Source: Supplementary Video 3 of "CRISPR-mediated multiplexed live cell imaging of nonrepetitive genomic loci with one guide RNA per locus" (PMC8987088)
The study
The authors label single genomic loci in living human cells with Casilio, in which dCas9 and a guide RNA carrying many Pumilio binding sites recruit fluorescent proteins, and use it to follow pairs of loci with or without the cohesin subunit RAD21.

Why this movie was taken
It shows a live HCT116/RAD21-mAID nucleus, in which RAD21 carries an auxin-inducible degron, treated with auxin (added 24 h before imaging) to deplete RAD21. Clover (green) marks the IER5L promoter; iRFP670 (red) marks its super-enhancer, about 500 kb away. Top, left to right: Clover, iRFP670, merge (scale bar 5 µm), then blue and orange enlargements of the boxed spot pairs (scale bars 1 µm), with arrowheads and the current distance printed. Bottom: pair distance (µm) against time (min), line colours matching the boxes. Images are maximum projections of deconvolved confocal z-series, one every 15 s for 10 min.

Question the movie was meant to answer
How far apart are the two loci in each pair when RAD21 is depleted, and how does this behave over minutes?

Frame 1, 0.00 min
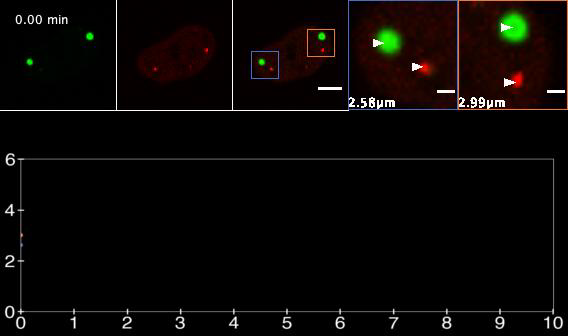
This HCT116 nucleus carries two promoter–super-enhancer pairs, probably the two homologous copies of the IER5L region. At each locus, dCas9 and a guide RNA studded with Pumilio sites gather many fluorescent proteins: Clover marks the promoter and iRFP670 the super-enhancer, about 500 kb away on the same DNA. Unbound iRFP670 probe probably gives the faint nucleoplasmic haze that outlines the nucleus, with darker patches that are likely nucleoli. The spots report where the loci are; their size reflects recruited fluorophore and optical blur, not the extent of the DNA.

Normally, cohesin is thought to extrude chromatin loops, reeling distant sequences together and restraining their motion. RAD21 closes the cohesin ring, so degrading it should remove those loops and leave the intervening chromatin to behave as a freer, thermally jostled polymer. The movie asks how far apart the loci then sit and how much that distance fluctuates.

After 24 h of auxin, both pairs are already clearly separated, at 2.58 and 2.99 µm. That is wide for 500 kb, which in interphase nuclei often spans about a micrometre or less, and fits chromatin lacking cohesin loops. RAD21 loss itself is not visible here, and one time point cannot show whether the separation persists.

A much fainter Clover focus lies right beside the first pair's super-enhancer. The second pair has none, so it is probably not iRFP670 light leaking into the Clover channel. It could be stray probe or another promoter copy; the distances use the bright spot.

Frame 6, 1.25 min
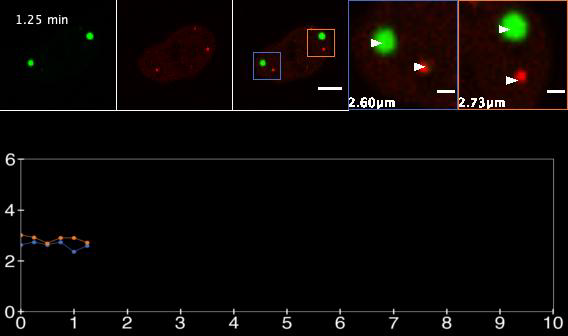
Both promoter–super-enhancer pairs stay far apart and jitter around that separation rather than drifting, so the wide spacing at the start was not a momentary excursion. Over 75 s one pair ranges from 2.36 to 2.68 µm and the other from 2.71 to 2.93 µm, with no approach to contact. The largest change, a drop from 2.68 to 2.36 µm in 15 s, is mostly undone by the next time point.

That drop exaggerates the movement. The printed distances appear to include depth, and most of the fall comes from the first pair's recorded depth offset going from about 0.9 µm to none; in the image plane its spot centres close by only 0.1–0.15 µm. Such small back-and-forth steps fit loci on a chromatin fibre kicked by thermal and ATP-driven forces, then pulled back by connected neighbours and crowded surroundings, with localization error added. Even without loops, chromatin is probably still confined, and crossing more than 2 µm would take far longer than a minute. Without an untreated nucleus, these distances cannot by themselves be credited to RAD21 loss.

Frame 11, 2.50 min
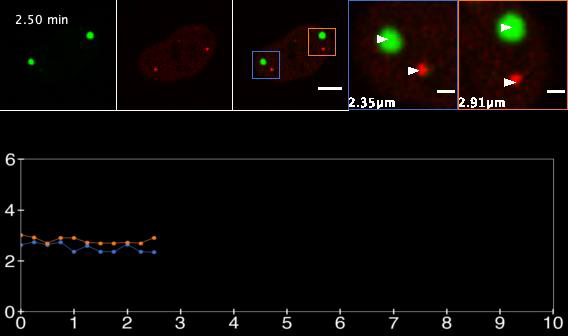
Both promoter–super-enhancer pairs remain far apart and still make no approach toward contact, so their separation now outlasts two and a half minutes. The first pair spends most of this interval at 2.35–2.36 µm, apart from one return to 2.65 µm at 2.00 min. Its spot centres confirm that excursion, moving apart by about a quarter of a micrometre and back within 30 s, so this locus pair does make brief local movements. The second holds at 2.71–2.73 µm before reading 2.91 µm, but its spot centres barely move.

The exact recurrence of values such as 2.36 and 2.71 µm shows that spot positions are read on a grid of about 0.2 µm, so a small shift can register as a full step. The second pair's last jump is probably that. The safer reading overall is slow, confined movement: surrounding chromatin probably holds each locus in its neighbourhood, and without an efficient reeling mechanism, diffusion rarely closes a gap this wide within minutes.

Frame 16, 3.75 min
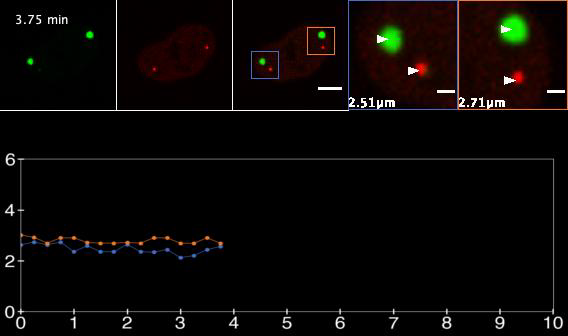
The first promoter–super-enhancer pair makes its closest approach so far, probably a confined chromatin fluctuation rather than the start of a contact. Its separation falls from 2.41 to 2.09 µm in one 15 s step, and the spot centres confirm a real in-plane shortening of 0.2–0.3 µm.

The printed rise that follows, through 2.20 and 2.38 to 2.51 µm, is mostly not a lateral return. At 3.50 min the pair is still about 2.1–2.2 µm apart in the image plane; the reading grows because a depth offset of about 0.9 µm, probably one optical section, reappears. By 3.75 min the centres have regained only 0.1–0.2 µm. The pair's axis has meanwhile turned by several degrees, while the line joining the two promoters keeps its direction, so the super-enhancer has probably shifted sideways relative to its promoter, as well as closer.

The second pair reads between about 2.7 and 2.9 µm, levels it has visited before, with its spot centres a little closer than at the start. Both pairs shorten at 3.00 min, but a common cause cannot be told from coincidence. Even at its closest, the first pair remains about 2 µm apart, with no sign of sustained reeling-in.

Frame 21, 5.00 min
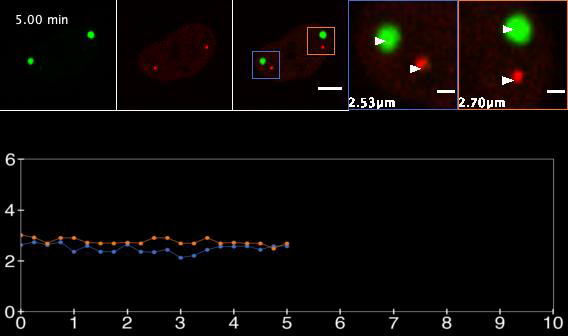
Both promoter–super-enhancer pairs hold their wide separation, but neither is quite as steady as the readings suggest. The first stays at 2.51–2.53 µm apart from one value of 2.38 µm, which looks like a lasting return from its 3.00 min approach. Those readings carry a depth offset of about 0.9 µm throughout. In the image plane the pair briefly reaches 2.4–2.5 µm at 4.00 min, then lies at about 2.1–2.3 µm, still closer than in the first two minutes. Whether its super-enhancer really sits at a different depth or merely straddles two optical sections cannot be decided.

The second pair stays at 2.70–2.73 µm except for 2.50 µm at 4.75 min, its shortest reading so far. Its spot centres also close by about 0.2 µm then, and recover only part of that 15 s later, so this is probably a small chromatin movement that the grid has enlarged or sharpened.

Halfway through the movie, neither pair has come within 2 µm. Loci that shift by a few tenths of a micrometre and no more suggest that losing cohesin need not leave chromatin roaming freely, though RAD21 depletion is still assumed here.

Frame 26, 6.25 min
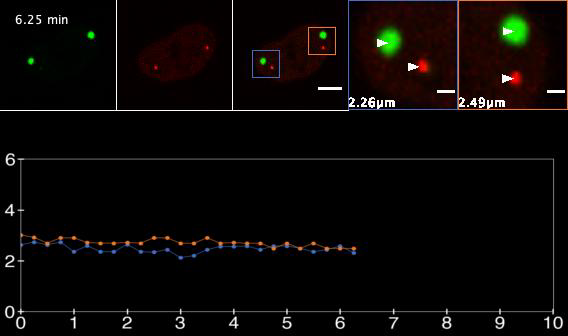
The second promoter–super-enhancer pair now tends to sit slightly closer than in the first three minutes, probably through slow wandering of its chromatin. Its readings alternate between 2.50 and 2.71 µm, then stay at 2.49–2.50 µm for the last three time points. The flat run suggests settling, but the spot centres keep fluctuating beneath it by more than 0.1 µm, around an average near 2.6 µm. The change since the opening minutes is about 0.2 µm, less than the half micrometre implied by the printed steps.

So small a shift, with reversals, fits a locus pushed about within viscous, entangled chromatin. It gives no reason to invoke directed reeling-in, although residual cohesin cannot be excluded.

The first pair shows no matching trend: it reads 2.26–2.53 µm, partly because the depth offset comes and goes, and its in-plane spacing varies around 2.2–2.4 µm. Its axis swings back toward its starting direction, so the loci continue to move relative to each other even when their distance hardly changes. The two promoters stay about 13.6 µm apart, which argues against uniform nuclear shrinkage. Both pairs remain more than 2 µm apart.

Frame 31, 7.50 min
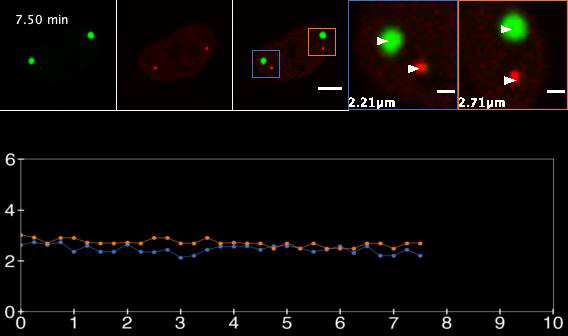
The second promoter–super-enhancer pair loosens slightly, so its closer spacing behaves as part of a reversible fluctuation. Its separation returns to 2.70–2.71 µm in four of the five new time points, with one reading of 2.49 µm. Its spot centres widen by only about 0.05–0.15 µm on average, so the chromatin has moved less than the printed step.

The first pair holds nearly constant at about 2.1–2.3 µm in the image plane. Its readings flip between 2.21 µm and 2.38–2.53 µm mainly because the recorded depth offset of about 0.9 µm comes and goes. That could be real motion in depth or an offset lying between two optical sections; either way, the loci are not repeatedly jumping apart sideways. It has not passed its 2.09 µm minimum.

With one pair slightly longer while the other is slightly shorter, uniform nuclear shrinkage is unlikely. Each pair probably wanders within its own chromatin neighbourhood, tethered and crowded. Neither shows steady shortening, but this is weak evidence against extrusion: in untreated HCT116 cells, loop anchors close at only about 0.07–0.16 kb/s [PMC12695666], too slowly to reel in 500 kb within minutes.

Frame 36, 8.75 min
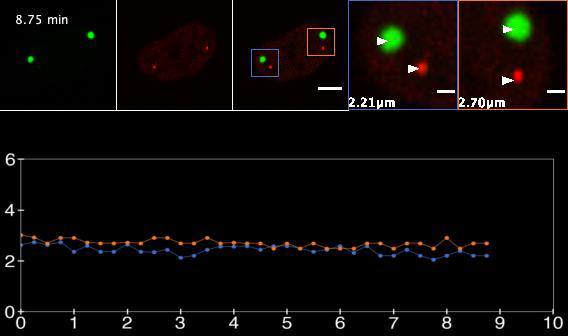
The first promoter–super-enhancer pair keeps a modestly shorter spacing, probably because its chromatin is lingering in a slightly different arrangement within the same confined neighbourhood. It reads 2.06 µm at 7.75 min, barely below its earlier minimum, then 2.21–2.38 µm, while its spot centres stay near 2.1–2.3 µm throughout, so that new minimum is only a readout step. Since 6.75 min the 2.5 µm readings of mid-movie have not returned, largely because the depth offset that raised them is now mostly absent.

Its distance hides another movement. The pair's axis has turned by about 10° since 6.50 min, several times more than the line joining the two promoters. That amounts to a sideways shift of some 0.4 µm between the loci at almost constant separation, most simply local chromatin motion rather than rotation of the whole nucleus.

The second pair swings from 2.50 to 2.91 and back to 2.49 µm within 30 s, while its spot centres change by only about 0.1 µm or so, so position readout accounts for most of this. Neither pair shows steady shortening.

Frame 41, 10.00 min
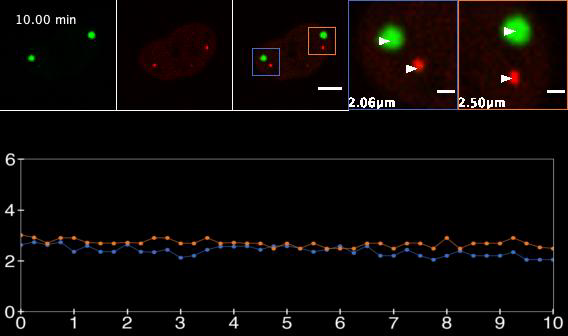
Both promoter–super-enhancer pairs end the movie somewhat closer, but still too far apart for contact, so ten minutes bring only modest fluctuation within a wide separation. At 9.25 min they read 2.35 and 2.91 µm, then they shorten: the first holds at 2.06 µm for three time points, its longest stay at its minimum, while the second eases through 2.71 to 2.50 µm. The spot centres confirm both movements, with the first pair at its closest in-plane spacing, about 2.0 µm, and the second shortening by 0.2–0.3 µm.

Rigid tilt would be a poor explanation, because shortening the first pair this much in the image plane should add more than a micrometre of depth, and the readings show almost none. The promoters stay about 13.4 µm apart, so the nucleus has not shrunk much either. Local chromatin relaxation in each pair, coinciding by chance, is the simpler reading, though a local deformation is possible.

The printed values finish about half a micrometre below their starts; in the image plane the net loss is about 0.4 µm for the first pair and 0.3 µm for the second. No printed distance falls below 2 µm. That fits chromatin lacking efficient cohesin looping, with loci that stay confined yet rarely meet, but this movie alone cannot show that RAD21 loss is the cause.

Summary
In this HCT116 nucleus, dCas9 and Pumilio-site guide RNAs gather Clover at the IER5L promoter and iRFP670 at its super-enhancer, marking two pairs that are probably homologous copies. Cohesin normally extrudes loops that bring such loci together. With RAD21 presumably degraded, the intervening 500 kb should behave as a less constrained but still crowded, connected fibre.

Both pairs began widely separated (2.58 and 2.99 µm at 0.00 min) and stayed so. The first shortened to 2.09 µm at 3.00 min. Its printed return to about 2.5 µm by mid-movie came largely from a recorded depth offset of about 0.9 µm; in the image plane it mostly stayed near 2.2–2.3 µm, and it ended at 2.06 µm. The second drifted from about 2.8 to 2.6 µm in the image plane by mid-movie, loosened slightly, and ended at 2.50 µm. Many single steps in the trace are readout steps, about 0.2 µm laterally and probably one optical section in depth. The picture is confined wandering, without contact between the measured spots or steady reeling-in.

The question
In this nucleus the loci lie about 2.1–2.7 µm apart in one pair and 2.5–3.0 µm in the other. They fluctuate by a few tenths of a micrometre over minutes, and no printed distance falls below 2 µm. The printed values appear to include depth, since the same lateral offset carries two different distances. Both pairs finish closer, by about 0.3–0.4 µm in the image plane, but two pairs over ten minutes cannot establish a trend.

The movie answers the descriptive question clearly. What RAD21 does needs its companions. In the paper's untreated nucleus the same two loci stay about 0.7–1.2 µm apart for ten minutes, two to four times closer than here. In its auxin-treated nucleus with a RAD21-independent loop, the loci stay within about 0.6 µm, so auxin does not separate every pair. Other work in HCT116 also finds that RAD21 depletion increases distances between loop anchors [PMC12695666]. Together these support cohesin loss as the cause of the wide spacing, but each movie shows one nucleus and none shows RAD21 itself. The absence of reeling-in over ten minutes is weak evidence, because anchors close at only about 0.07–0.16 kb/s even in untreated cells [PMC12695666].

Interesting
First, each promoter-to-super-enhancer axis keeps its general direction but is not fixed. Both axes turn by roughly 8–9° in the same sense over the movie, while the line joining the two promoters turns only about 2–3°. The first pair's axis also swings by about 10° and back. Part of the turning is therefore probably nuclear rotation and the rest local chromatin motion that distance alone misses. I am fairly sure of the turning, less of the cause. Tracking axis angle in 3D over hours, with and without auxin, alongside fixed reference loci, would test it.

Second, both pairs shorten together after 9.25 min. Rigid tilt fits poorly, because the lost lateral distance does not reappear as depth, and the promoters stay about 13.4 µm apart. Coincidence or local deformation remains. My confidence is low. Finer depth sampling and additional reference loci would separate these.

Third, a faint Clover focus sits within about 0.3 µm of the first pair's super-enhancer in every frame, and nothing similar appears at the second pair. It may be off-target probe. It could instead be a second, weakly labelled promoter copy, for example on a sister chromatid, in which case one promoter would be far closer to the super-enhancer than the printed distance says. Confidence in the focus is high, in its identity low. Losing cohesin need not separate sisters before mitosis, since Drosophila cells can keep sister cohesion in G2 with little cohesin [PMC4991795], so spot number alone cannot stage this cell. A second promoter guide, a non-targeting guide control and a live PCNA or FUCCI reporter would tell these apart.

